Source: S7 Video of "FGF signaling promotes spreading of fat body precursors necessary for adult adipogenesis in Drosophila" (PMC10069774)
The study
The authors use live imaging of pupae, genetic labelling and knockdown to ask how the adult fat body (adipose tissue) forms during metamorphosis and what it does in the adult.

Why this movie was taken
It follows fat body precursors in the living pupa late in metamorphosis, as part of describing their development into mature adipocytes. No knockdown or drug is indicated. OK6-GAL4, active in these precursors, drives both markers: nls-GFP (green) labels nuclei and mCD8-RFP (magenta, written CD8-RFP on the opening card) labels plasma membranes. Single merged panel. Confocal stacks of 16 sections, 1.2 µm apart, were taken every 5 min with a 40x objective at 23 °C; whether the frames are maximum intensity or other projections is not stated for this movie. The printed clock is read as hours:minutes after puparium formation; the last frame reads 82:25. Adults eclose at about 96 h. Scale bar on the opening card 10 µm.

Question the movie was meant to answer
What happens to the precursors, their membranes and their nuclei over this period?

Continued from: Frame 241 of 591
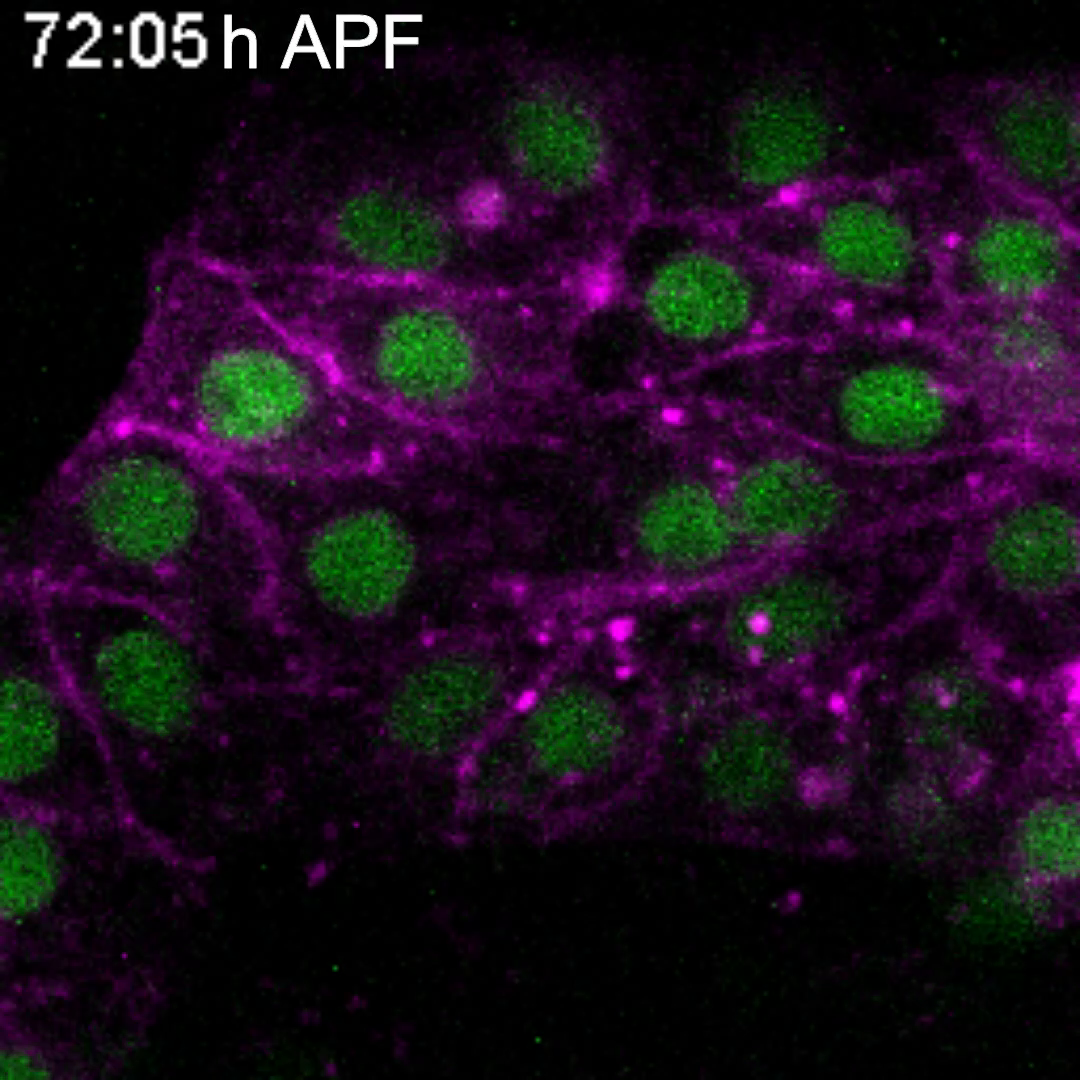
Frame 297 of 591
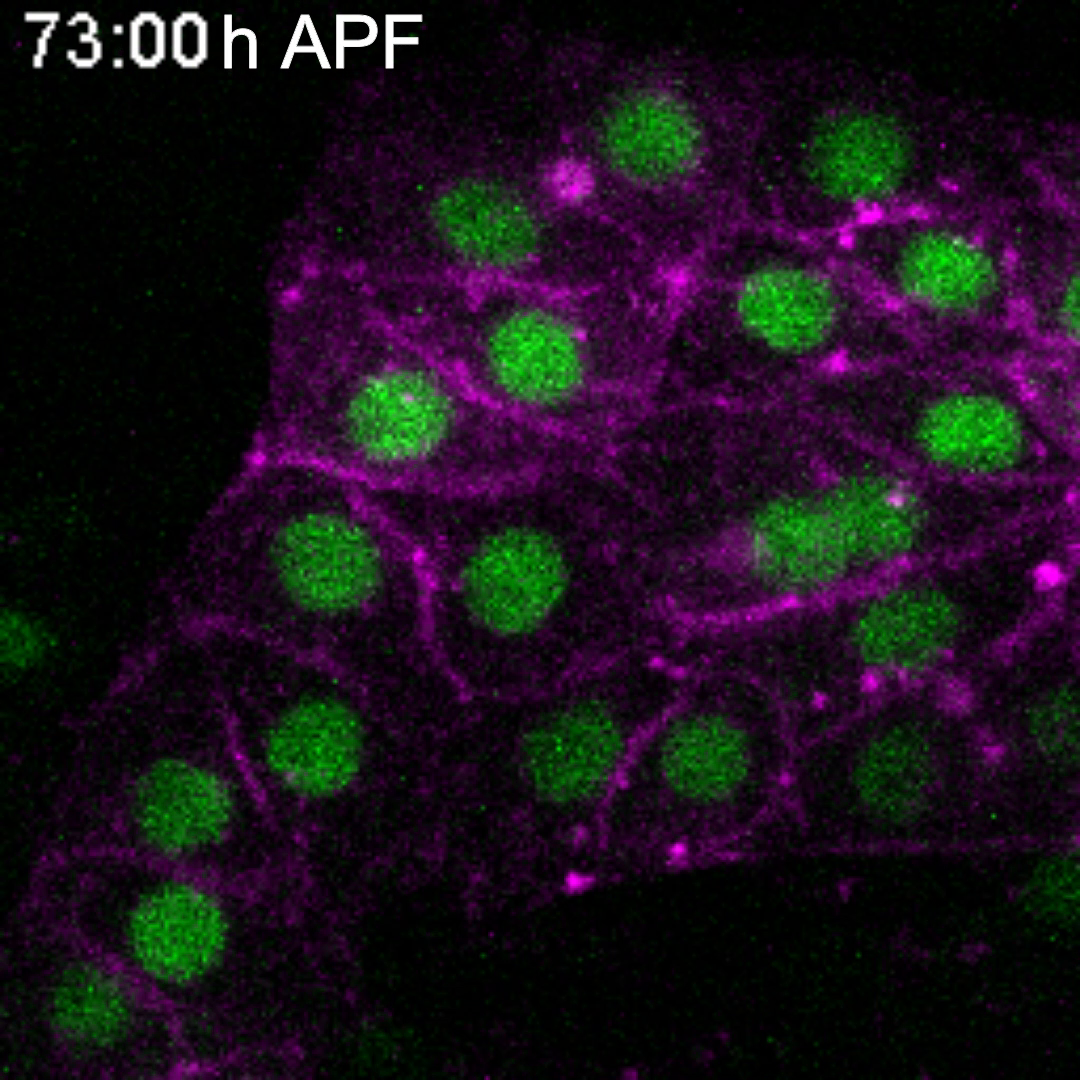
The touching nuclei beneath the spindle-shaped cell may share a cytoplasm, but nothing in this interval settles it. Over 55 minutes they move together with the shifting sheet, no continuous mCD8-RFP wall appears between them, and by 73:00 their nls-GFP outlines overlap. Two neighbouring cells overlapping at different depths would look the same, and how such nuclei came to share a cell lies outside the movie. A diffuse mCD8-RFP patch beside the nearer nucleus, present since about 72:40, may be internal membrane, membrane seen face-on or material lying over the sheet.

The spindle-shaped cell stays separate from this pair. The wall beneath it, long and continuous at 72:05, drops out at about 72:30, comes back as a clear curve from 72:35 to 72:50, and is thin and faint again by 73:00. A wall that returns within minutes has tilted, not opened. Nearby, the wall flanking the candidate partner toward the free edge stays clear throughout, giving a firm starting state for that cell.

The dark round spaces change shape and blend into their surroundings, which fits gaps or vacuoles better than stable lipid droplets. No nucleus visibly divides.

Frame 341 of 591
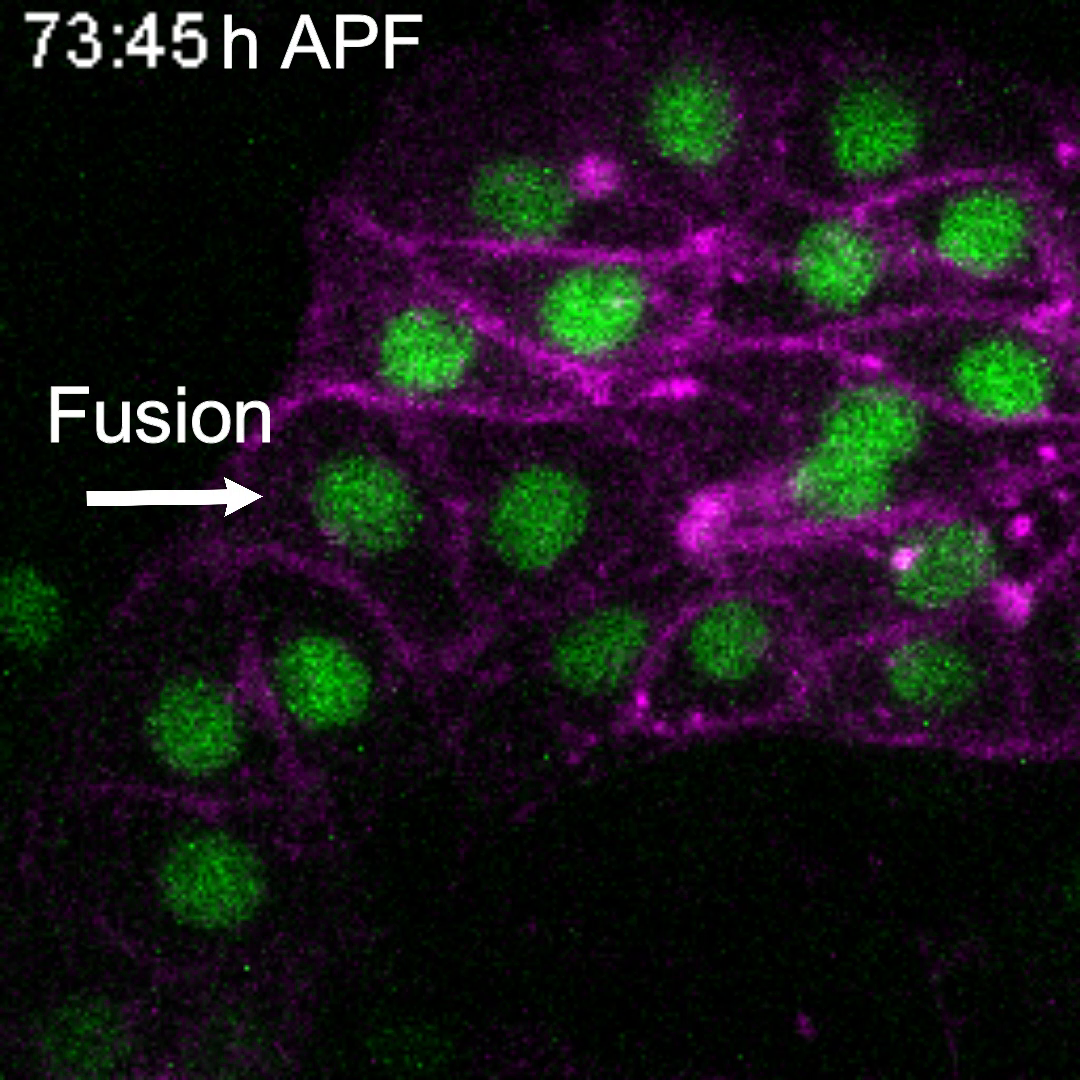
The precursor at the free edge and its inner neighbour, the candidate partner followed earlier, are probably beginning to fuse. A strong, continuous mCD8-RFP wall separates their nuclei through 73:20, when the authors' arrow appears. It thins at 73:25, keeps only its outer half as a clear line at 73:30, turns diffuse at 73:35 and leaves a few fragments at 73:45. The inner half never comes back, although the walls flanking the pair stay visible and many nearby boundaries sharpen, so local opening fits better than general focus loss. The sheet shifts around 73:35, though, so tilt is still possible, and complete merger is not shown. Both nls-GFP nuclei stay separate, 8–9 µm apart.

The wall beneath the spindle-shaped cell is again visible from 73:05, so that cell has not joined the touching nuclei. That nuclear pair turns across the cell's long axis but keeps two lobes, arguing against nuclear fusion. The diffuse mCD8-RFP patch beside it spreads away from the nuclei, then appears compact and bright near the pair's wall at 73:45, perhaps folded or internalised membrane, or a loose body passing over the sheet.

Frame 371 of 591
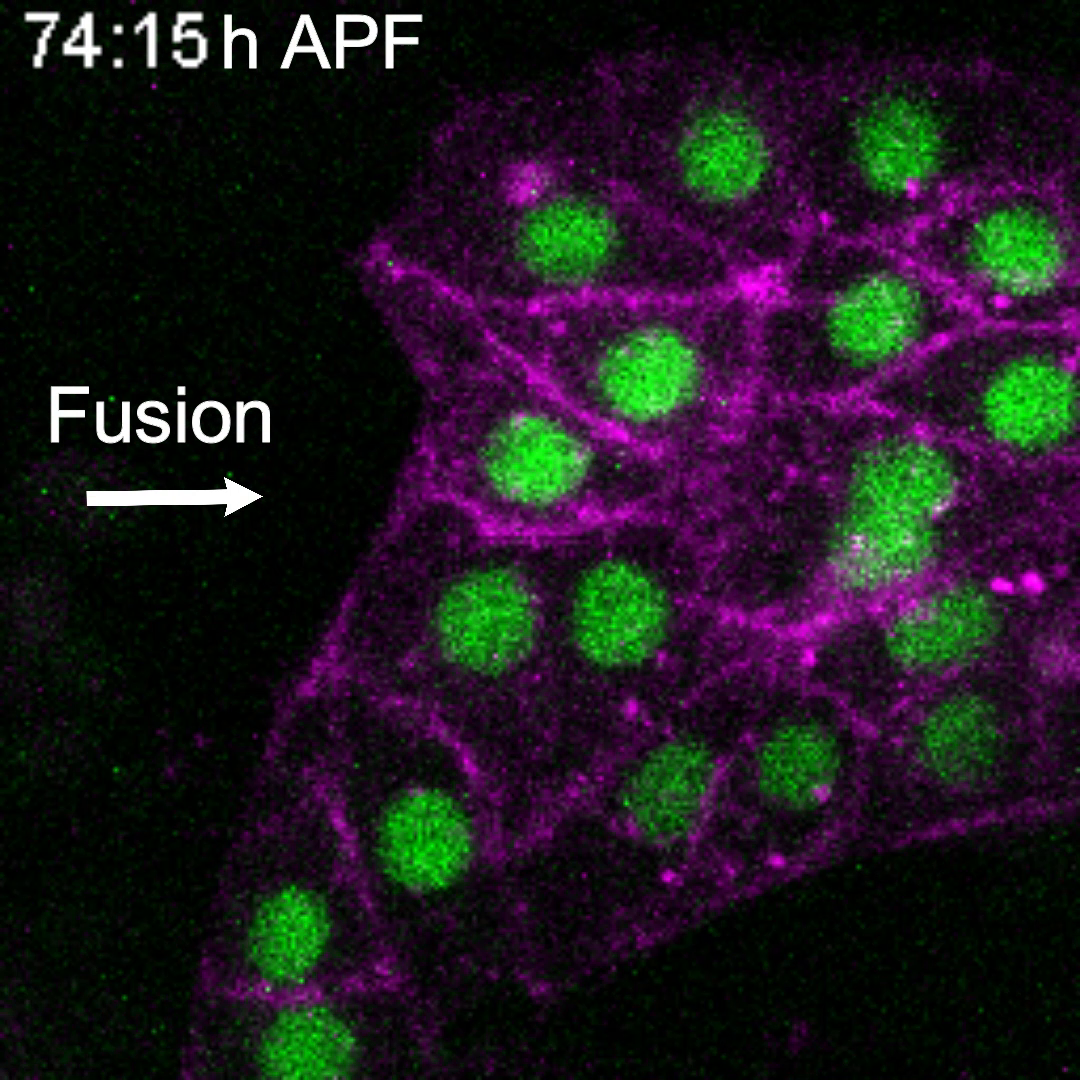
The marked pair has now probably merged into one binucleate cell. At 73:50 the shared mCD8-RFP wall survives only as a short stub hanging from the wall above, and by 73:55 and 74:00 as specks lying free between the nuclei. From 74:05 no line is left, while walls flanking the pair and between neighbouring precursors stay visible or sharpen. Such selective loss makes tilt less likely, as at the first fusion site, and stub and specks look like the last remnants of a membrane breaking up. Both nls-GFP nuclei persist and draw closer, from about 9 to under 7 µm between 73:45 and 74:15. A shared cytoplasm would allow this, but the sheet is also bending and other nuclei shift relative to each other, so active nuclear transport is not shown.

Between this cell and the older touching nuclei, an mCD8-RFP boundary becomes visible around 74:05 and is diffuse afterward, so a larger syncytium is not supported. The touching nuclei remain two-lobed.

The compact mCD8-RFP patch leaves the side of that pair by 73:50, and a diffuse patch then crosses neighbouring nuclei and fades. If they are the same object, it was loose material passing over the sheet rather than folded or internalised membrane.

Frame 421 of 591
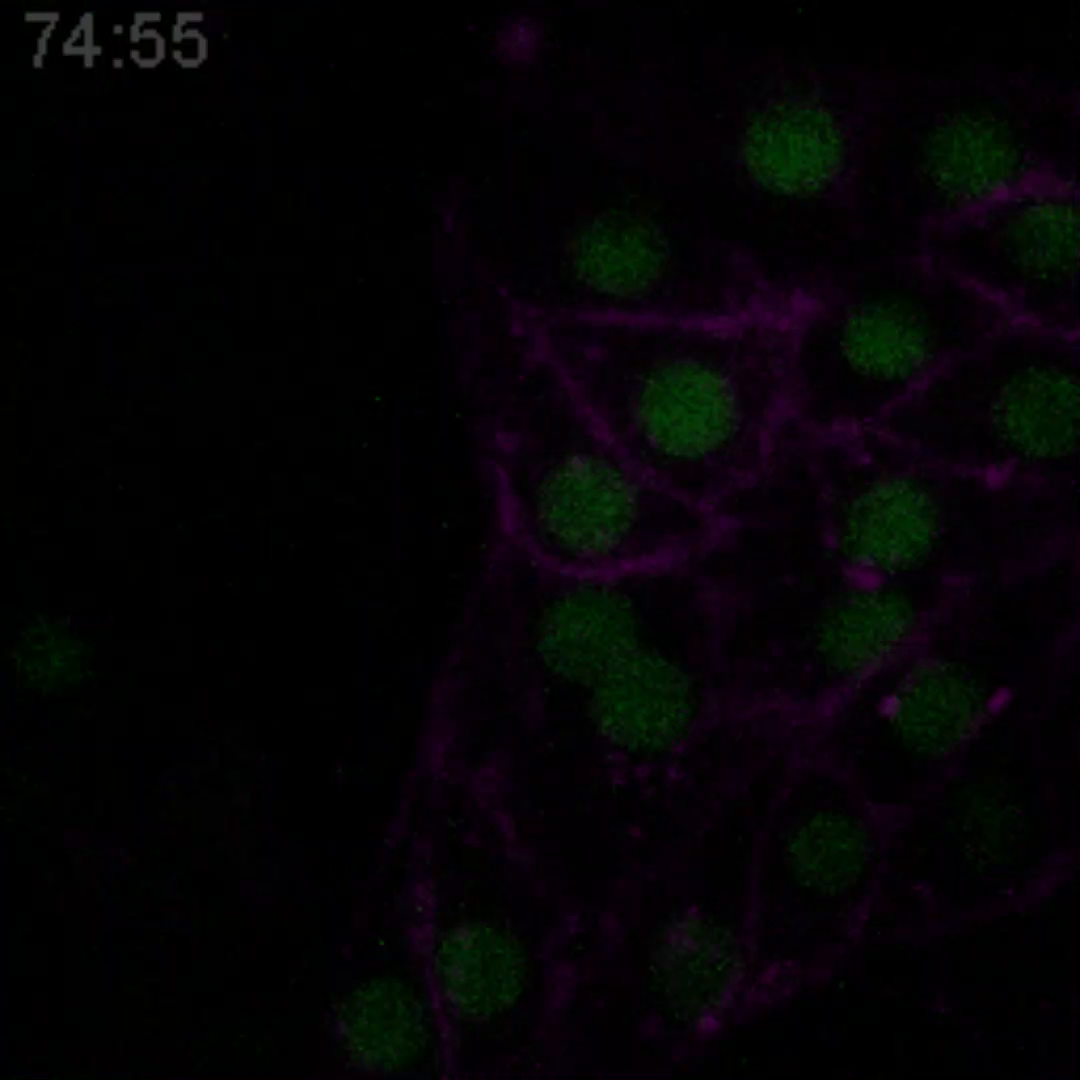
The newly fused cell brings its two nuclei into contact, as the first fused cell did. Their centres close from nearly 7 µm at 74:15 to about 4 µm, less than one nuclear diameter, by 74:30; the nuclei then shift to a diagonal arrangement and remain two-lobed through 74:55. No mCD8-RFP wall returns between them, while the wall toward the free-edge neighbour above sharpens into a continuous arc, which strengthens selective fusion over tilt. Microtubule motors could draw the nuclei together, but the sheet is also lengthening, and two clearly walled-off nuclei farther along the free edge approach each other too, so tissue deformation may contribute.

The older touching nuclei move apart by 74:40, showing that they had not fused. A diffuse membrane patch passes over the lower one at 74:30 and lies beside it at 74:35. Bright mCD8-RFP spots or a short bar then sit in the gap between the two at 74:40, 74:45 and 74:55. These could be puncta or part of a wall, so whether this pair shares a cytoplasm is undecided.

The membrane-rich body near the upper free edge moves off the sheet, as loose material would. The final dimming is an editing fade.

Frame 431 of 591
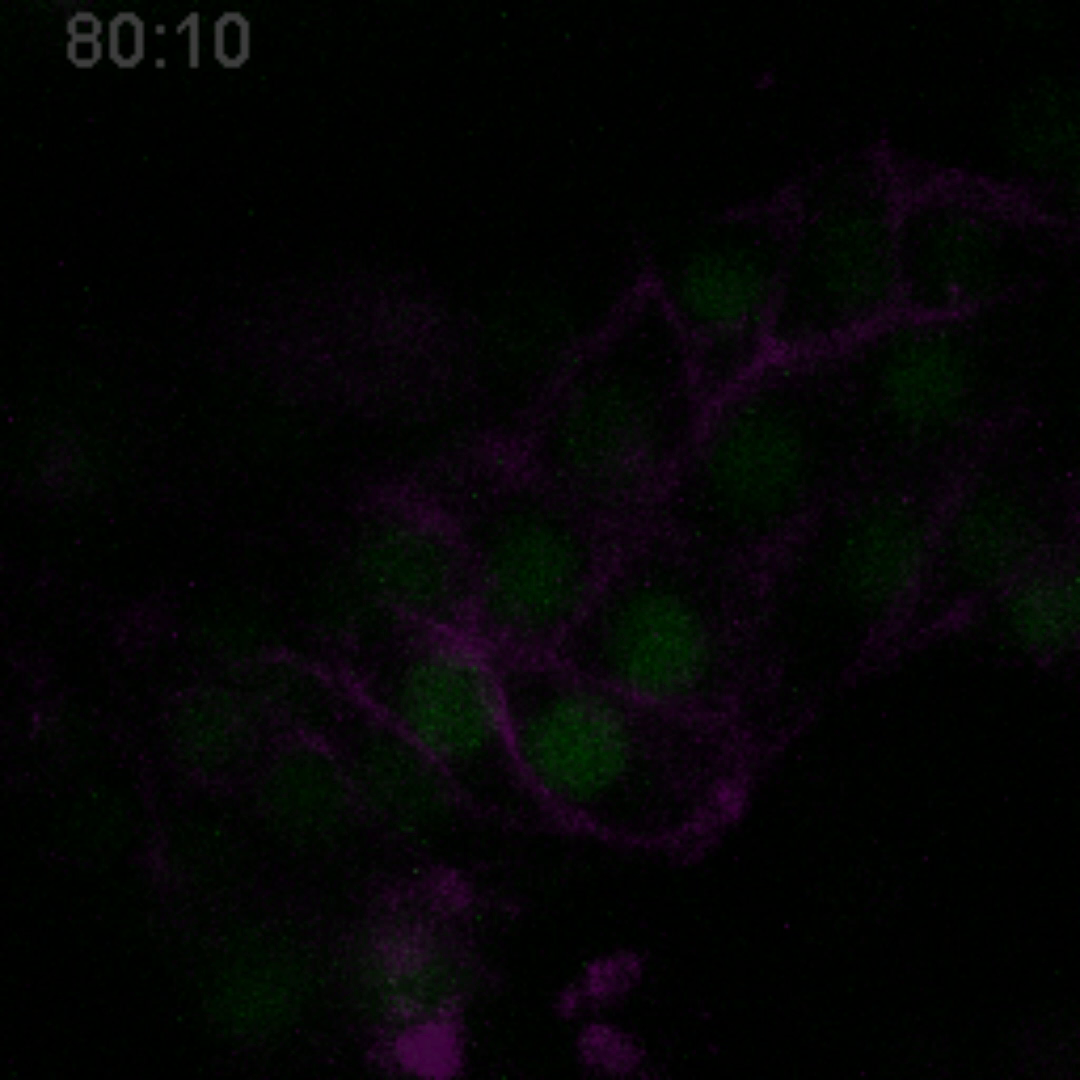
The clock has jumped to 80:10, so this third sequence shows an older sheet, about 16 hours before eclosion, and not what became of the binucleate cell at 74:55. Many precursors still look mononucleate at this later stage. At the rounded lower margin, one cell has a single nls-GFP nucleus inside a curved mCD8-RFP boundary, and a thinner wall separates it from the neighbour just inside the sheet. That wall is a good one to watch, because both nuclei are distinct and its starting state is clear.

Farther inside, the two nuclei below the thick diagonal membrane have only a short, diffuse band of mCD8-RFP between them. They could already share a cytoplasm, but several boundaries here are broad and diffuse, as tilted membrane would be, so fusion cannot be inferred.

Irregular mCD8-RFP-rich bodies lie in the cavity beyond the margin, probably debris, dying cells or phagocytes carrying labelled membrane. The sequence is fading in, so the dimness says nothing about OK6-GAL4 activity.

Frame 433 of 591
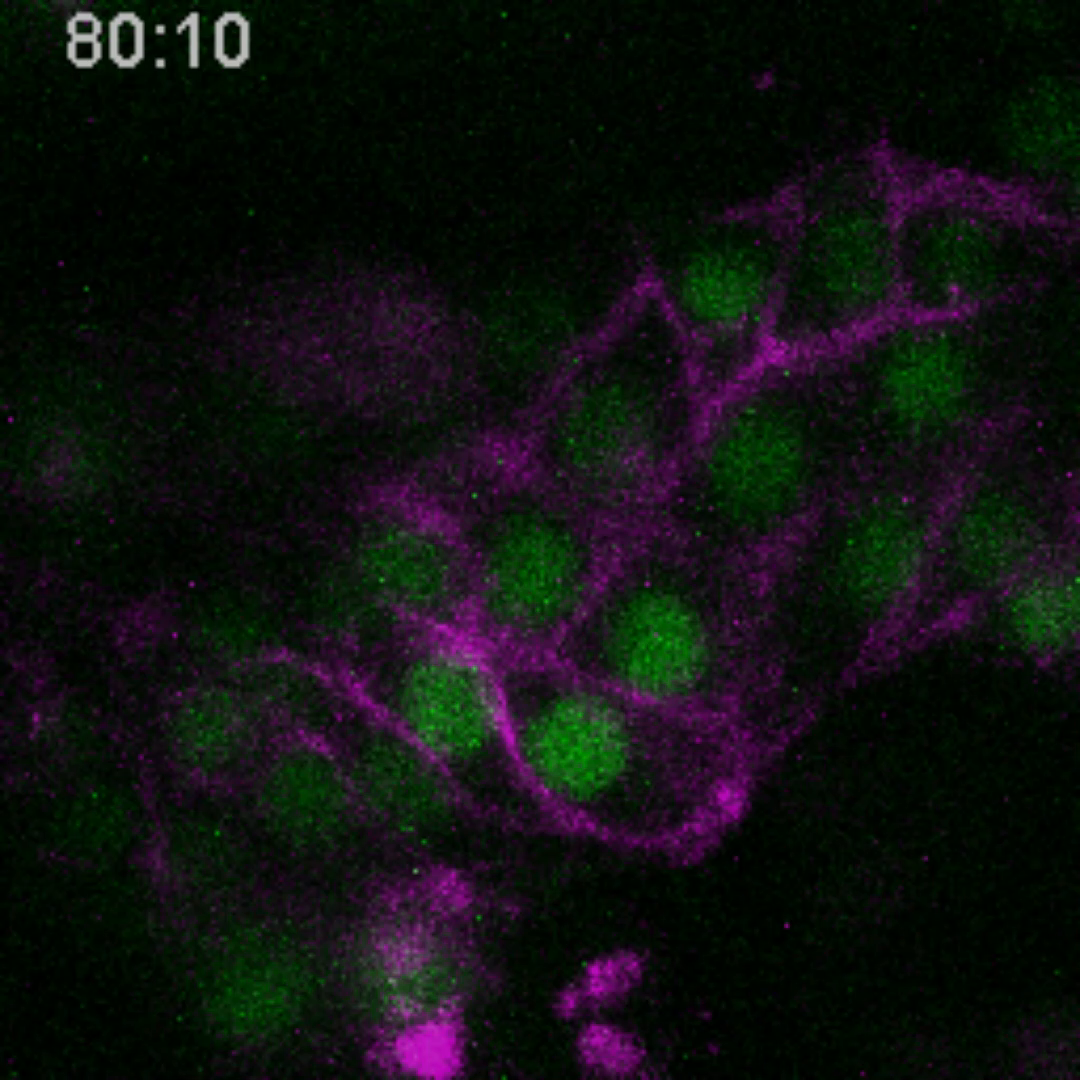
The precursors have not changed, because the clock still reads 80:10 and every nucleus and boundary holds its place. Both markers brighten together only because the sequence is fading in.

The clearer view firms up the starting state for any fusion. The cell at the rounded margin is closed off by a strong mCD8-RFP wall on one flank and a thinner one toward its inner neighbour. That thinner wall is distinct between the two nuclei but becomes diffuse toward the free margin, so only loss of its distinct part would suggest fusion. The narrow cell across the strong wall is also mononucleate, as are the cells above the thick diagonal membrane, each nucleus separated from the next by a wall. The pair below that membrane has a diffuse mCD8-RFP band partly between its nuclei, so it is more likely two cells with a tilted wall than one.

The largest membrane-rich body in the cavity overlaps weak nls-GFP, so it may be a dying cell, or lie over another nucleus. The smaller bodies show no nls-GFP, which fits anucleate fragments or swallowed membrane inside an unlabelled cell.

